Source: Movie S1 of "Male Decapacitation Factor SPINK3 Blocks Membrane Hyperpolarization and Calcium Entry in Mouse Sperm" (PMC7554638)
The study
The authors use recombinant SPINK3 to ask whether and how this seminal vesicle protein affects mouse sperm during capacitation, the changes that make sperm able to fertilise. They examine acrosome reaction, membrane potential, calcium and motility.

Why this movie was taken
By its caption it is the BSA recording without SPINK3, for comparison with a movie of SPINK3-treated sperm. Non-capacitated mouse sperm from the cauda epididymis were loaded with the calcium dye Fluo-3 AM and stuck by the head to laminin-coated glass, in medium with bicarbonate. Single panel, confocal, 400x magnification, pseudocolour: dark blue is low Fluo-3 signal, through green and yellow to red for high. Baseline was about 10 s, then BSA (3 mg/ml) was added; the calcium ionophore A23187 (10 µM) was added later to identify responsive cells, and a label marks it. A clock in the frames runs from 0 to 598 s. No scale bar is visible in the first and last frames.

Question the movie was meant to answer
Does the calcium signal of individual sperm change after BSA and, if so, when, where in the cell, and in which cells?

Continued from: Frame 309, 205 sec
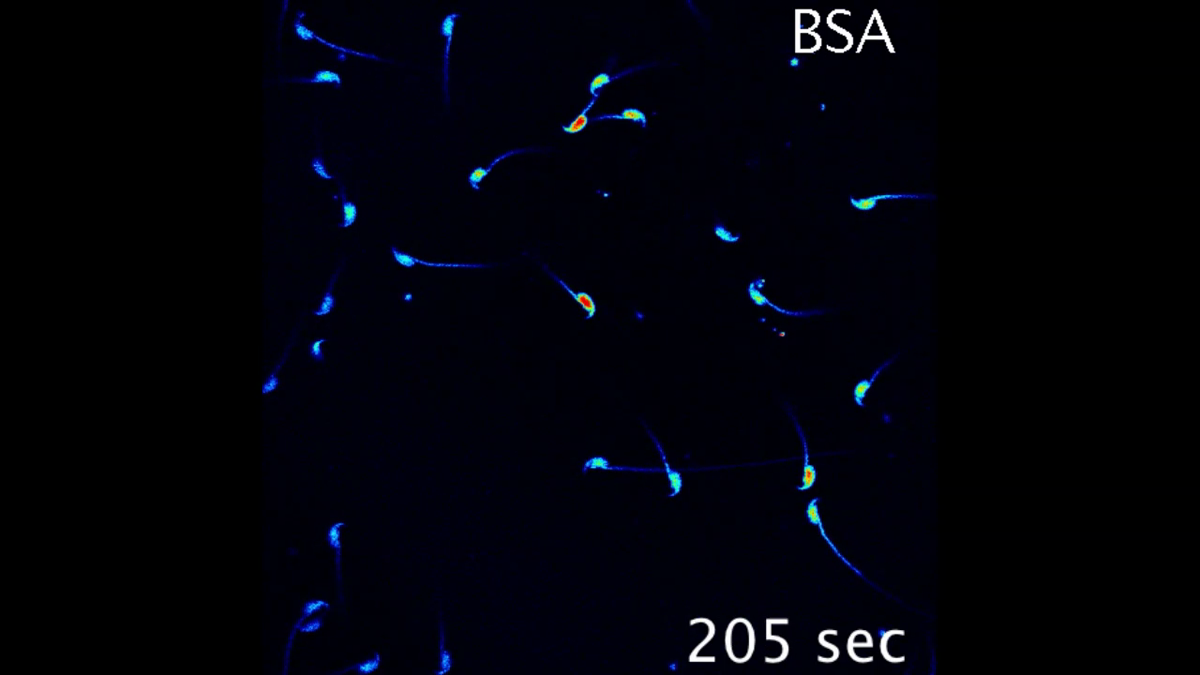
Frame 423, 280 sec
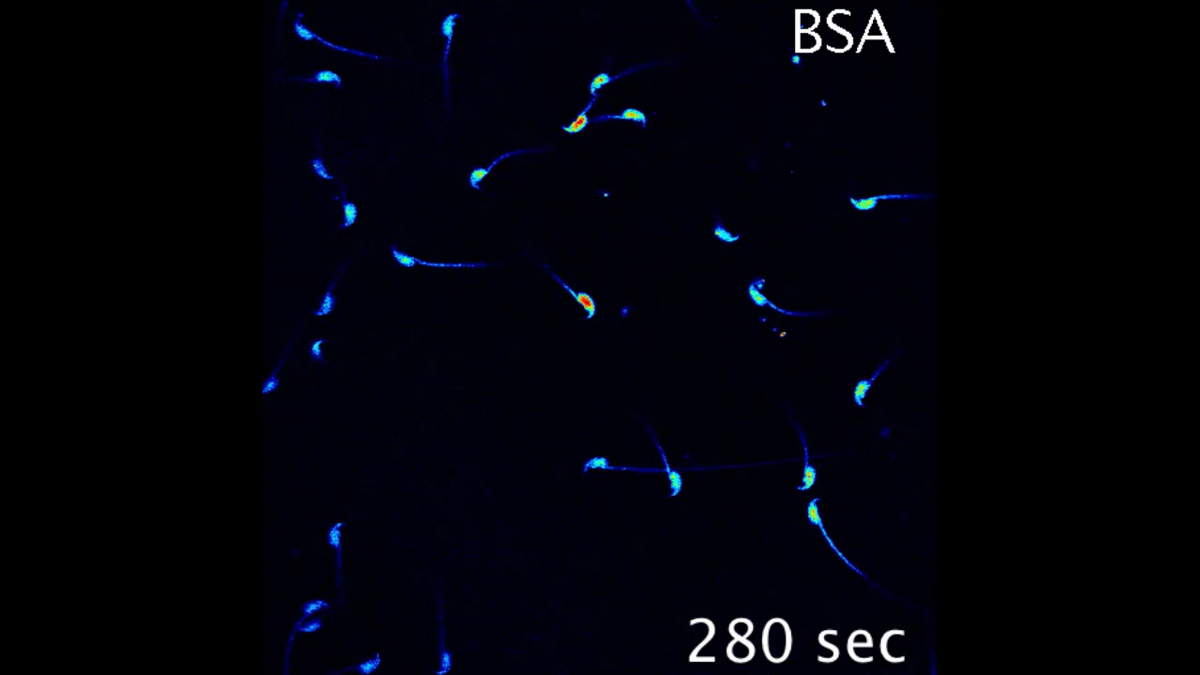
The calcium plateau is no longer uniform: one sperm is slowly coming down while most others hold. In the upper cell of the lower pair, head Fluo-3 signal is still near its peak at 218 s, then declines unevenly through 280 s, giving up about a third of its rise and ending close to its neighbour's level. Its head stays in place and the neighbouring head barely changes, so a field-wide focus shift or bleaching explains this poorly. Calcium extrusion may now exceed entry or release in this cell; slow dye leakage or a slight tilt could also contribute. The loss takes about a minute, unlike the sudden dye loss expected from gross membrane rupture.

The central head and the lower head of the upper group remain high, although their peak regions are slightly smaller by 280 s, too little to call a shared recovery. The dim left-edge heads keep their several-fold rise. Midpieces show no clear new rise or wave, so nothing suggests calcium moving from the fading head into its tail.

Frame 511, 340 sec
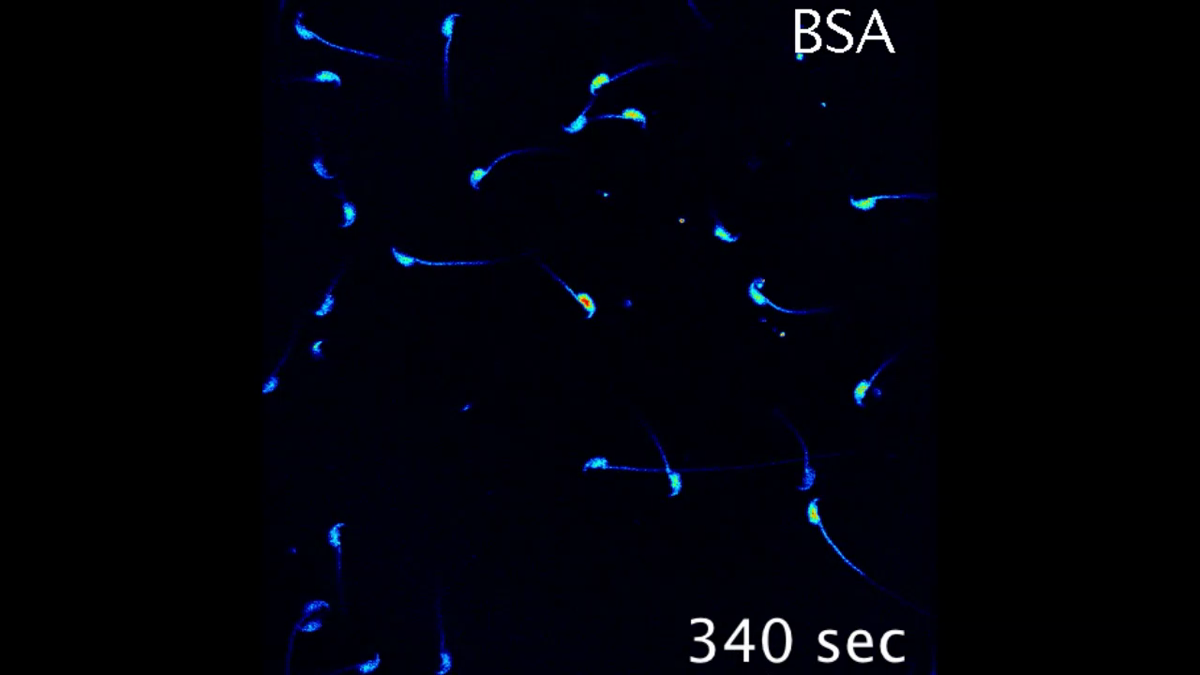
Two of the strongest responders are now losing their calcium plateau. In the upper cell of the lower pair the fall begun earlier continues: most of the remaining rise is gone by 300 s, and head Fluo-3 signal then fades slowly to a weak level. The lower head of the upper group follows, still near its peak at 290 s and down by about 60 percent of its rise at 340 s. Both heads appear to step down together at 300 s, but that step falls on a single refresh of the recorded video, so their descents were probably smoother than they look and the shared moment is not evidence of a common trigger. A dim head in the lower left group has also begun to fade.

The central head is only slightly lower and both cells' neighbours hold, so focus or bleaching cannot explain these losses. Extrusion may be overtaking calcium entry or release, but dye could also be escaping through a damaged membrane, or from the acrosome if some was trapped there. The first cell's midpiece remains faintly visible, arguing against complete dye loss. The ionophore can help: a strong rise would show that these heads still hold usable dye.

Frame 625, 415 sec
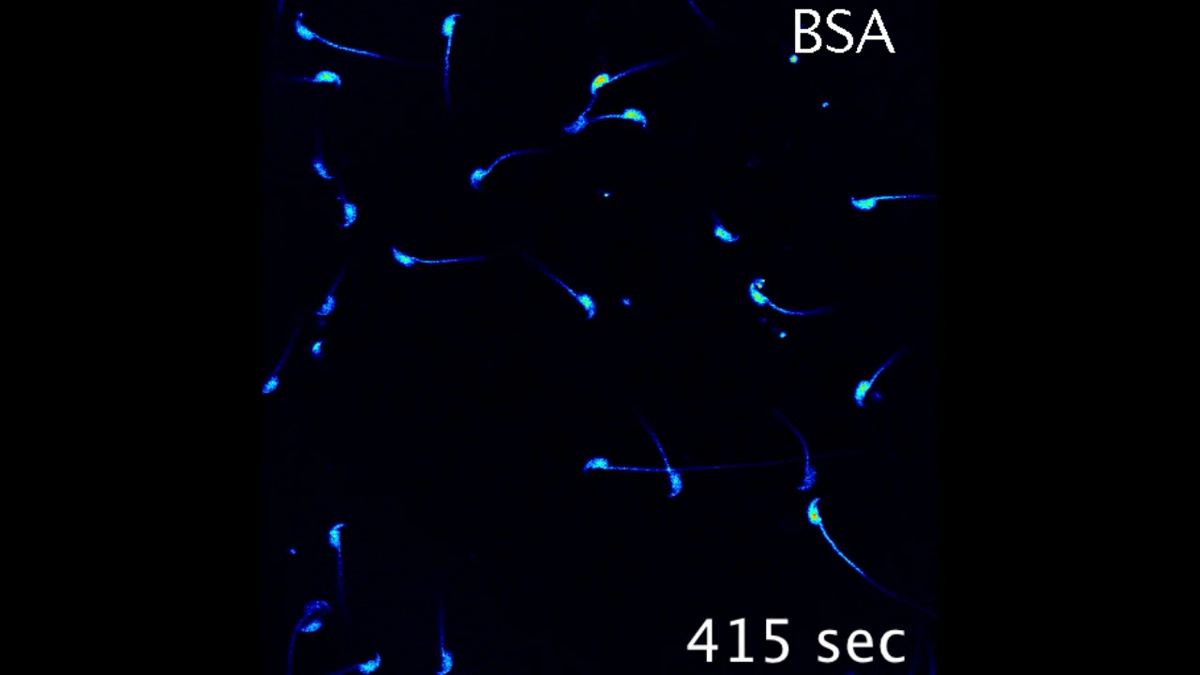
The last of the three strongest early responders is now losing its calcium plateau. The central head, already slipping slightly at 340 s, falls steadily from about 350 s and has given up roughly 70 percent of its rise by 415 s, while its midpiece dims much less. The upper cell of the lower pair remains dim, and the lower head of the upper group fades further.

The BSA response in these cells therefore looks like a minutes-long elevation that ends on each cell's own schedule. Dimmer cells join them: the head to the left of the upper group and the sperm crossing its neighbour's long tail each lose about a third of their rise, and one head in the lower left group loses most of it. A smaller drop in the head near the right edge could be focus, since cell-free particles also dim. The upper head of the upper group and the lower cell of the pair stay high, and several left-edge heads even creep up.

A loss greater in the head than in the midpiece could reflect locally reduced calcium entry or release, stronger extrusion, or dye escaping from the head. The ionophore must separate these.

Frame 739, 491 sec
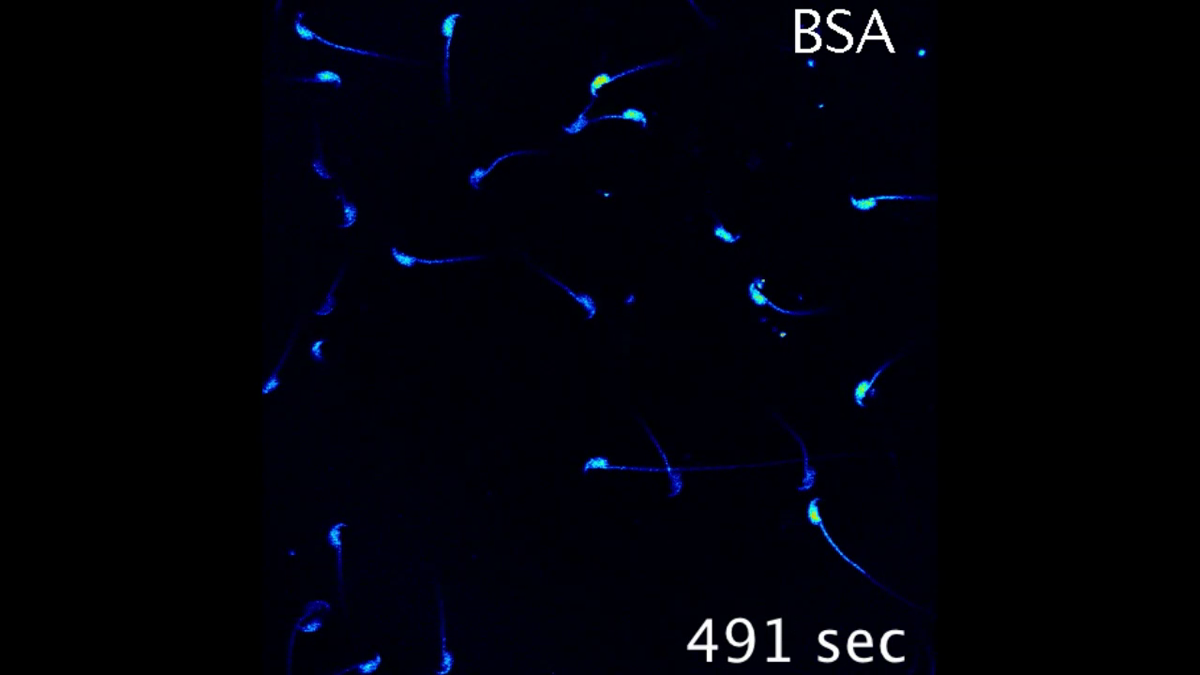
The BSA-evoked calcium elevation is ending in more sperm, but not in all. The central head finishes its decline and is now back at its own pre-BSA Fluo-3 level, with its midpiece dimmer too. The sperm whose tail crosses its neighbour's long flagellum also returns to its starting level, while that neighbour's head nearly holds. On the left, two dim heads that had risen about fourfold after BSA lose three quarters or more of that rise together, mostly between about 430 and 475 s, while the small head beside the lower one keeps its signal.

Such differences between neighbours argue against focus or bleaching as the main cause. Several cells fall back toward where they started and then slow, which suits calcium returning to its resting balance, with extrusion again matching a reduced entry. Dye leakage or export has no obvious reason to stop there, though it could still contribute.

The upper head of the upper group and the lower cell of the pair stay the highest, with only slight losses, so calcium control or dye retention differs between cells.

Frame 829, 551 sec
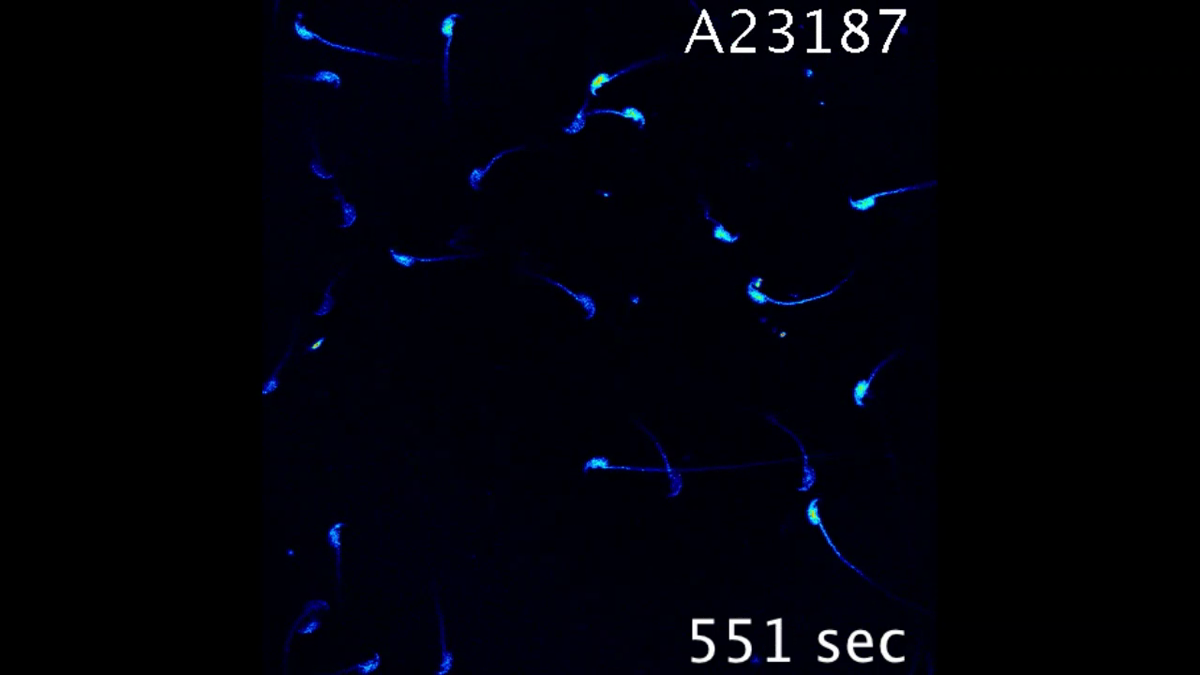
The sperm have just met the ionophore A23187, and so far they show only mechanical disturbance, with no calcium rise. In the preceding minute most had settled: the faded heads stay weak, and the upper head of the upper group and the lower cell of the pair stay high. A few heads on the left still lose signal gradually, so the BSA response has not quite finished ending.

By 551 s several flagella have moved while most heads remain anchored. The sperm beside the cell-free particles shows much more midpiece, the one near the right edge swings its tail, and the small left-hand head narrows to a bright, compact profile, while a few other heads at the left edge dim. As with the BSA addition, flow and tilt into or out of the optical section explain these changes better than calcium entry, because neighbouring heads gain nothing.

A23187 exchanges calcium for protons across membranes without needing channels, but it must first mix and partition into them. The continued dimness of the faded heads therefore does not yet show that they have lost usable dye.

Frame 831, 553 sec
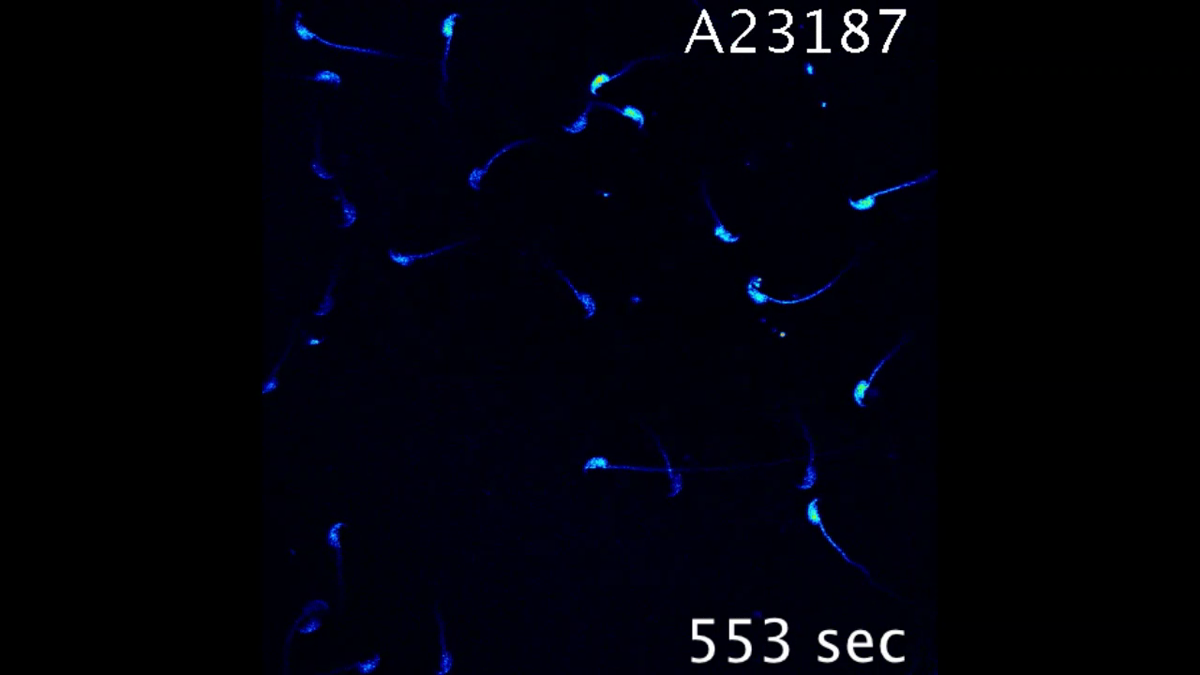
The sperm still show no calcium rise from the ionophore two seconds on; the added fluid continues to push their flagella about. Several midpieces, including those of the central cell, the upper cell of the lower pair and the sperm crossing its neighbour's tail, shift in broadly the same direction while their heads stay anchored. Independent beating would be unlikely to coordinate separate cells this way, so residual flow remains the better explanation, though weak bending could add to it.

The faded heads remain weak, and the upper head of the upper group and the lower cell of the pair stay among the highest, with small peak losses. Heads along the left edge dim by about a fifth to a quarter, and the small one there loses the bright, compact profile it had at 551 s. As after BSA, this suggests that the optical section has shifted, most at that edge, rather than a fall in calcium. A23187 has probably not yet carried enough calcium across the membranes, so this brief lag cannot tell low calcium from lost dye.

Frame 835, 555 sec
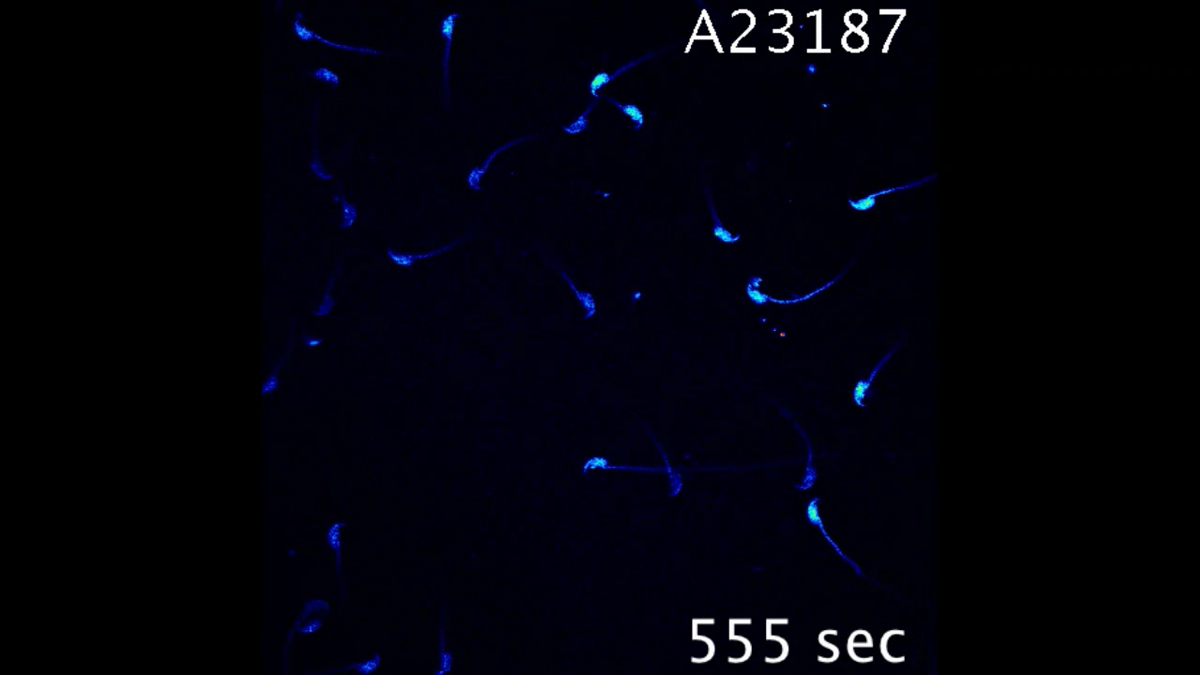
The sperm still show no calcium rise about four seconds after the fluid carrying A23187 reached them. Instead, almost every head dims a little further. The central head and the other faded heads stay weak; the upper head of the upper group and its right-hand neighbour lose about a tenth of their Fluo-3 signal; and heads along the left edge lose up to a quarter more. A fresh, shared dip that is deepest along one edge fits a focus change after the addition, as it did after BSA, better than sudden calcium extrusion.

Residual flow probably still moves the flagella: that of the upper cell of the lower pair swings further to one side while its head stays anchored, and a loose, elongated body appears below the pair at 554 s and is gone a second later. Weak bending could add to the tail movement. The ionophore has probably not yet carried in enough calcium to outpace extrusion and buffering, so whether the faded heads still hold usable dye remains open.

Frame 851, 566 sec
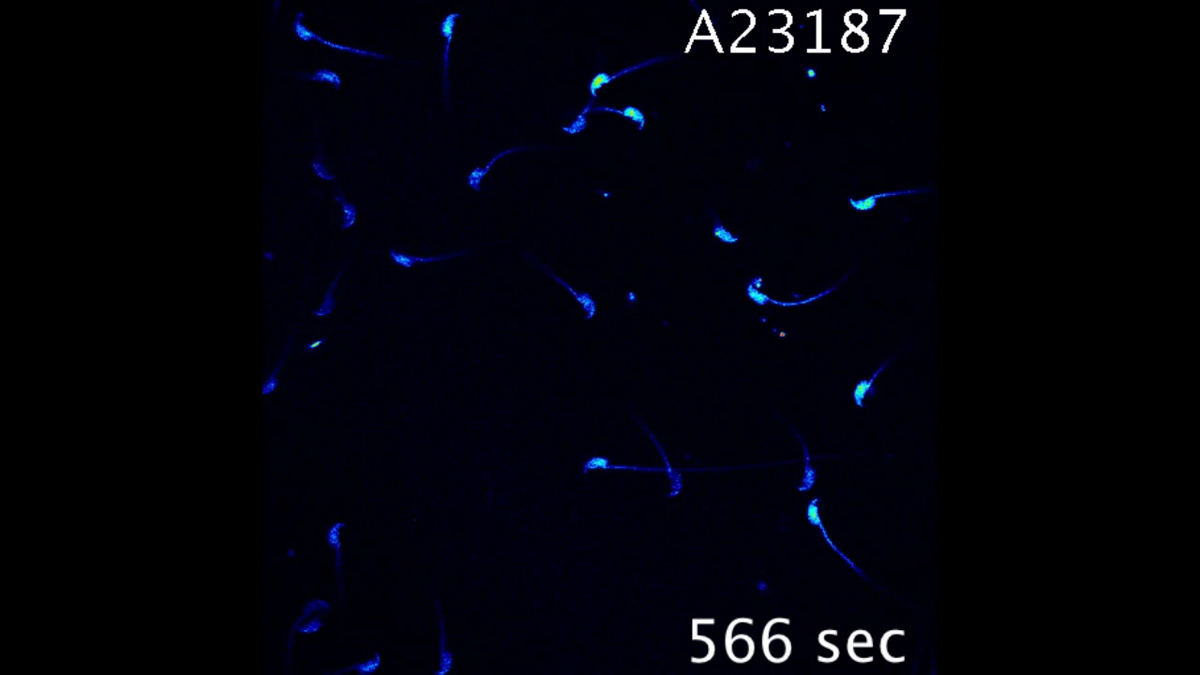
The first sign of the ionophore is probably appearing in sperm that had faded, about 15 s after its fluid arrived. In the upper cell of the lower pair, head Fluo-3 signal climbs from its lowest point at 555 s to somewhat above its level before the addition, and the head to the left of the upper group climbs back to its own. The lower head of the upper group and the central head have only just regained their earlier level. The upper head of the upper group and its right-hand neighbour also recover what they lost, but no more, and the lower cell of the pair stays slightly below.

Much of this is refocusing after the fluid disturbance, because nearly all heads regain some signal; most left-edge heads have yet to recover. The excess in the cell of the pair is what refocusing explains least, and A23187 carrying calcium in faster than it is pumped out would fit. It is still small, so the other faded heads' continued weakness says nothing yet about lost dye.

Flagella shift less than before while heads stay anchored, so the flow is probably subsiding; the midpiece fading from view on one right-hand sperm more likely left the optical section.

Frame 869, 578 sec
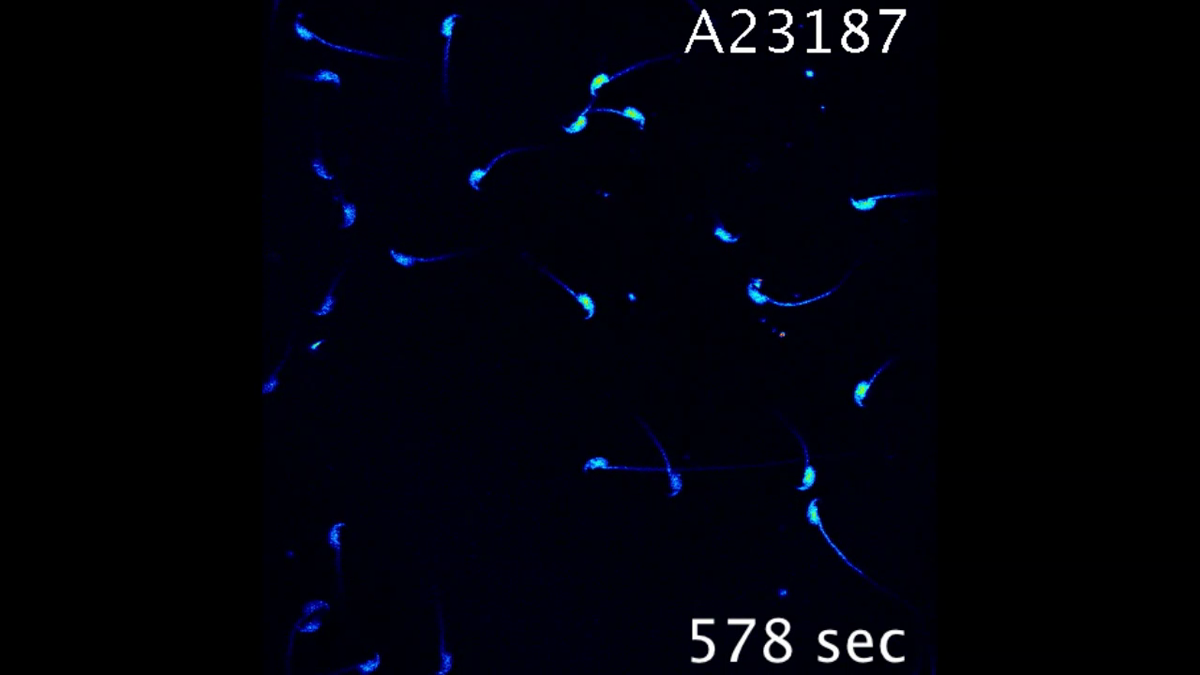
The ionophore is now raising calcium in the sperm that had faded, and scarcely in the others, about 20 to 27 s after its fluid arrived. Fluo-3 climbs first in the upper cell of the lower pair, clearly by about 570 s, then within a few seconds in the central head, the lower head of the upper group and the head to its left. The gain is in the rear and middle of the head, while heads stay anchored and midpieces change little. The sperm crossing its neighbour's tail nearly doubles its signal, and two dim left-hand heads that had lost a fourfold BSA response more than double theirs. The heads that had stayed high hardly gain, and fixed cell-free particles show no matching rise, so refocusing explains this poorly.

A23187 is probably now carrying calcium in faster than these cells can extrude or buffer it. Heads that rise like this still hold usable dye, so their earlier fading probably reflected falling calcium, at least in large part, though partial leakage remains possible. The still-high heads may have calcium or dye occupancy near its limit.

